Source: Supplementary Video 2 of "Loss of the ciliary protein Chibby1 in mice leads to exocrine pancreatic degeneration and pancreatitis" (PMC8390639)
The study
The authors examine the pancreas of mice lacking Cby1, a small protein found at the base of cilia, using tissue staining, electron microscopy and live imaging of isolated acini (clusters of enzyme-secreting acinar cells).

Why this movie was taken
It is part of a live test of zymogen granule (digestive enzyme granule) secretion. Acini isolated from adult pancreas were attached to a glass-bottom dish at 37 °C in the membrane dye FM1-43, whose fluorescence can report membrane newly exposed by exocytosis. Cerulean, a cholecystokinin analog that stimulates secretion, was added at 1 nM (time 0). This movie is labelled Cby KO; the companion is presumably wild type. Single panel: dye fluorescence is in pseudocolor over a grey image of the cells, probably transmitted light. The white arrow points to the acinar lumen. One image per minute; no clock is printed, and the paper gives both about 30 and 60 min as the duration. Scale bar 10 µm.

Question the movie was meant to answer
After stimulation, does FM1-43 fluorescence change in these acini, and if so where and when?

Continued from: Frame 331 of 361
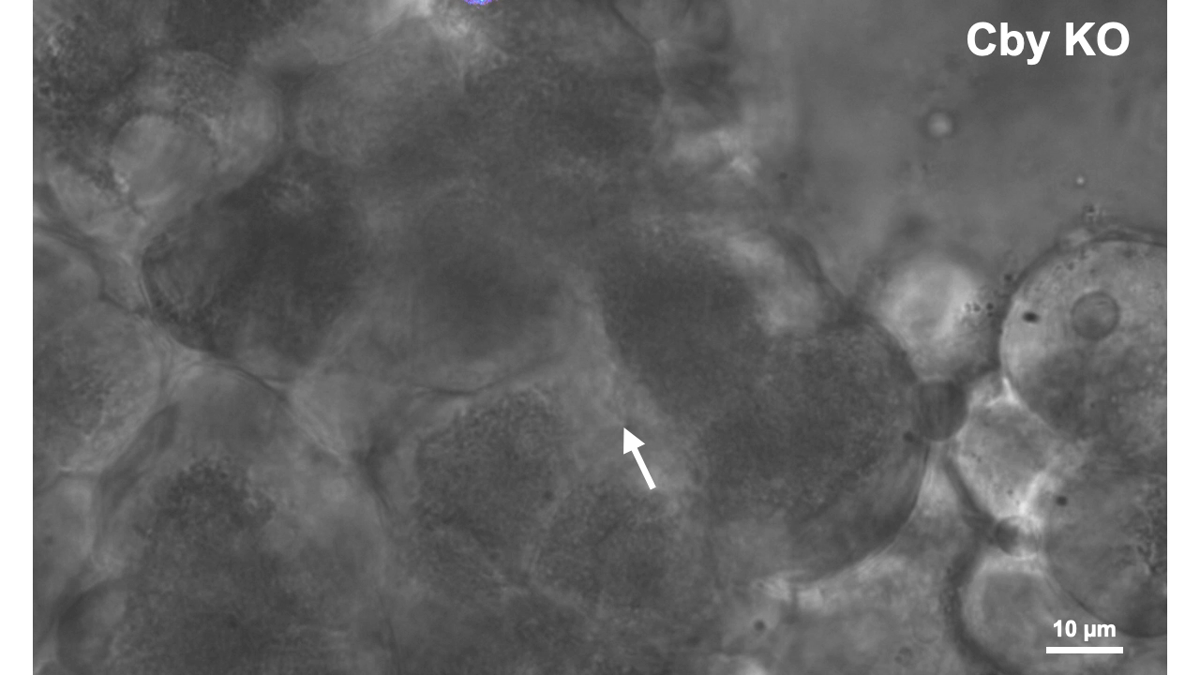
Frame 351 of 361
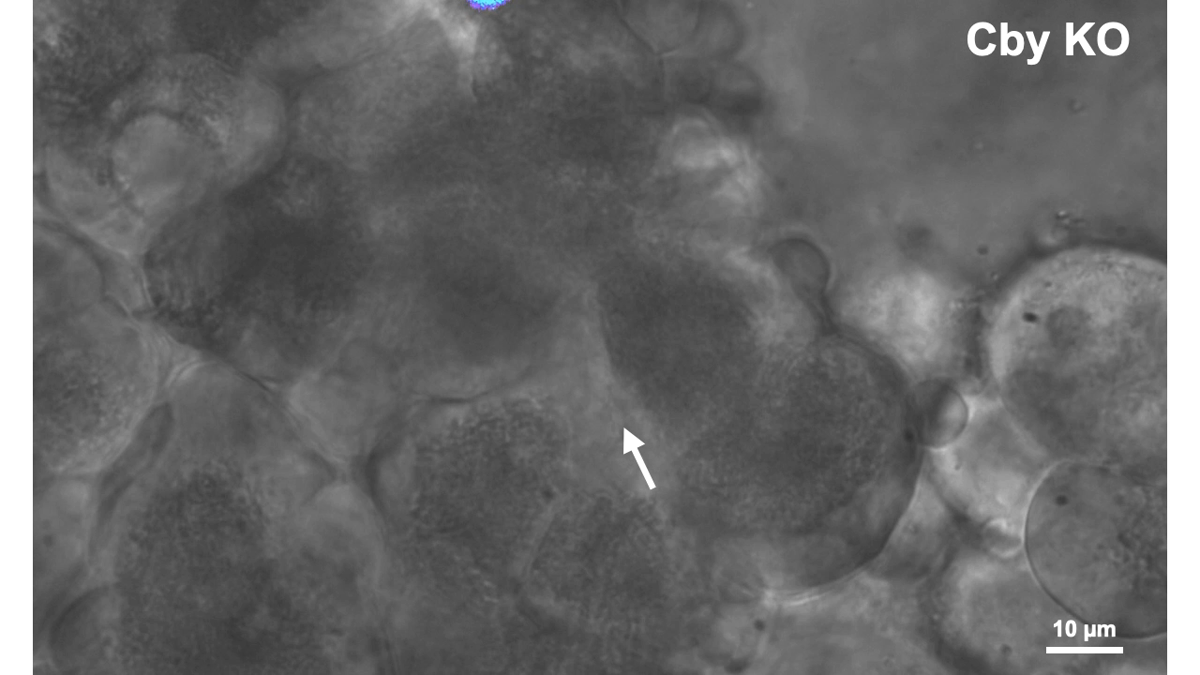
The Cby1-deficient acini near the end of the record, about 35 minutes in, without a detectable secretory response: FM1-43 stays below threshold at the arrowed lumen and the granule-rich zones persist. Weak fusion or a lumen closed to dye still cannot be excluded.

The cells' basal surfaces remain distorted. The round body against the bulging cell turns from dark to clear-centred with a crisp rim, and it widens along the cell edge from roughly 7.5 to 9 µm over two minutes. It is therefore probably a small bleb that is still inflating, although the changing focus may add to its apparent size. A bud about 7 µm wide, joined to the acinus by a narrow neck, also becomes distinct on its outer margin. Such a neck could precede pinching off, but no release is seen, and its edge was faintly visible earlier.

In the neighbouring acinus, the round body fades as focus shifts. Its size and place in granule-free cytoplasm beside the granules suit a basal nucleus.

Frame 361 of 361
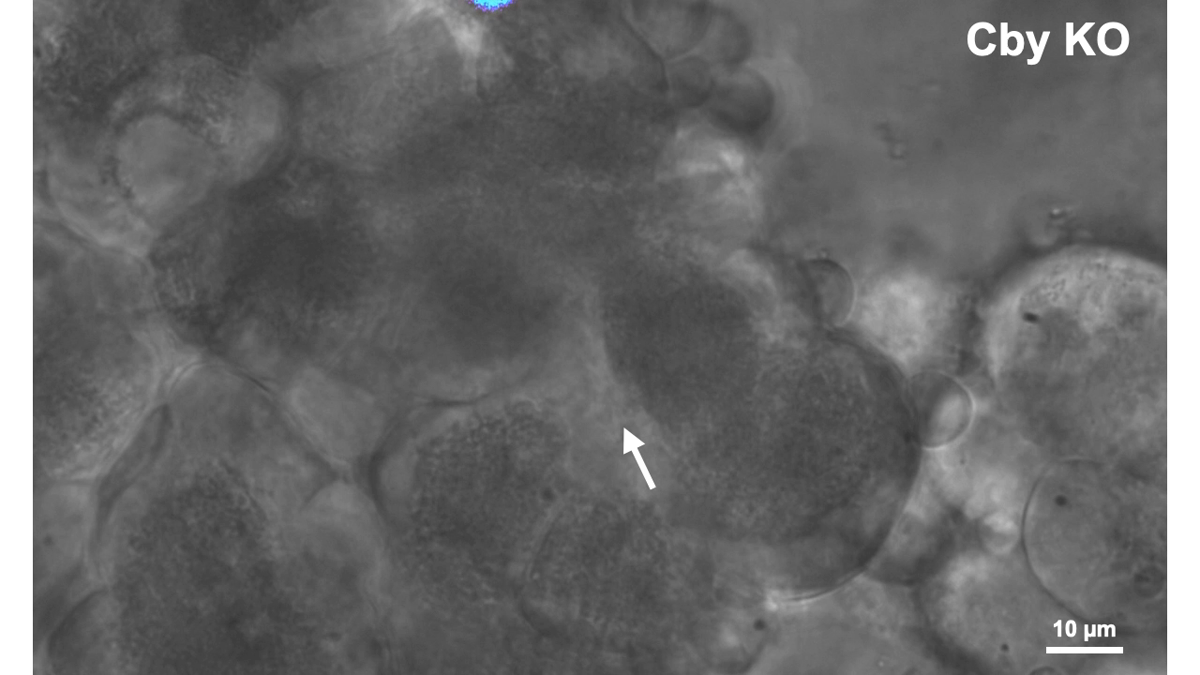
The Cby1-deficient acini finish the record, at about 36 minutes, with their basal surfaces still blebbing and no detectable apical secretion. FM1-43 stays below threshold at the arrowed lumen, and granule-rich zones persist. Over this whole record these cells show no strong dye response to 1 nM cerulean, whereas the wild-type lumen lights early and is still lit in its last image. That contrast fits impaired secretion without Cby1, but weak fusion, a lumen out of focus or one closed to dye remains possible in this single field.

The rounded body on the bulging cell's basal surface projects slightly farther and widens from roughly 9 to 10 µm along the cell edge, its crisp rim suggesting slow, continued inflation. The necked bud moves a few micrometres and now lies broadly against the acinus, without visible release. Blebs at the upper margin also become more distinct, perhaps through focus. Such widespread surface distortion suggests overstimulation or isolation stress. Either could suppress secretion in this acinus, although the wild-type companion has blebs and still gives a luminal signal.

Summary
Pancreatic acinar cells store digestive enzymes in zymogen granules near the apical lumen. In normal acini, CCK-receptor stimulation raises calcium apically and drives granule fusion there, which FM1-43 can report if the dye reaches the lumen. These Cby1-deficient cells begin full of granules and show no detectable luminal dye response through the end, about 36 min at one image per minute. In the wild-type companion, the arrowed lumen lights about a minute after the first image, grows to its largest area by about 26 min and stays lit. Granule-rich zones persist in both, so retained granules do not show failed release.

The visible change is basal. Small granule-free domes appear on the acinus's outer margin from about 8 min and enlarge to roughly 9 µm by 15 min. A definite bleb forms on the bulging cell by about 17 min, and a second by 20 min. The first widens from roughly 7 µm at 19 min to 13 µm at 26 min, probably as cytosolic pressure inflates membrane detached from its actin cortex. Its later size is uncertain because focus shifts and a neighbouring acinus crowds in. A further bleb on the same cell widens from about 7.5 to 10 µm in the last three minutes.

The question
In these Cby1-deficient acini, FM1-43 fluorescence does not visibly rise at the arrowed lumen, along apical borders or around granules after stimulation, in any image of the record. The only displayed signal is a patch at the field edge, bright from the start, shrinking from about 17 min and nearly gone by 28 min, so it is probably a damaged cell or debris that leaves focus or the field.

The movie answers the question partly: it shows no strong response, but cannot show that secretion is absent. Bath-facing bleb membrane is unlit here and in the wild type, so the threshold may hide modest fusion. The wild-type signal shows that the assay can detect secretion, but this lumen may still have been closed to dye or out of focus, since focus drifts here. One field per genotype, with display settings not stated, is consistent with a Cby1 effect but cannot establish it.

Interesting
1. Basal blebs grow over minutes without clear retraction (frames 171 to 291), far longer than the 1 to 2 min cycle of blebs in many cells (PMC4632591). Cortical repair may be failing, through overstimulation or isolation stress. The wild-type acinus has blebs too, one from its first image, so blebbing is not specific to Cby1 loss. I am fairly sure of the blebbing, unsure of the cause. Test: image F-actin and a viability dye in both genotypes, with vehicle and a cerulean dose series.

2. The bulging cell's clear basal rim narrows as granules approach the surface (frames 231 to 261). Cytosol draining into the bleb or lost granule confinement could explain this, but focus contributes, since an edge partly returns by frame 291. Confidence is low to moderate. Test: three-dimensional imaging of labelled granules and plasma membrane.

3. A clear, round body roughly 13 µm across, bordered by granules, becomes distinct in a cell at the upper left (frames 261 to 361). It may be a stimulation-induced vacuole, which can reach 12 µm in strongly stimulated acinar cells (PMC6023832), but an overlying bleb is possible, and a clear area was already faintly present at frame 151. It is about twice as wide as the probable nuclei seen here and in the wild type. Confidence is low. Test: nuclear dye, a fluid-phase tracer and electron microscopy, with unstimulated controls.

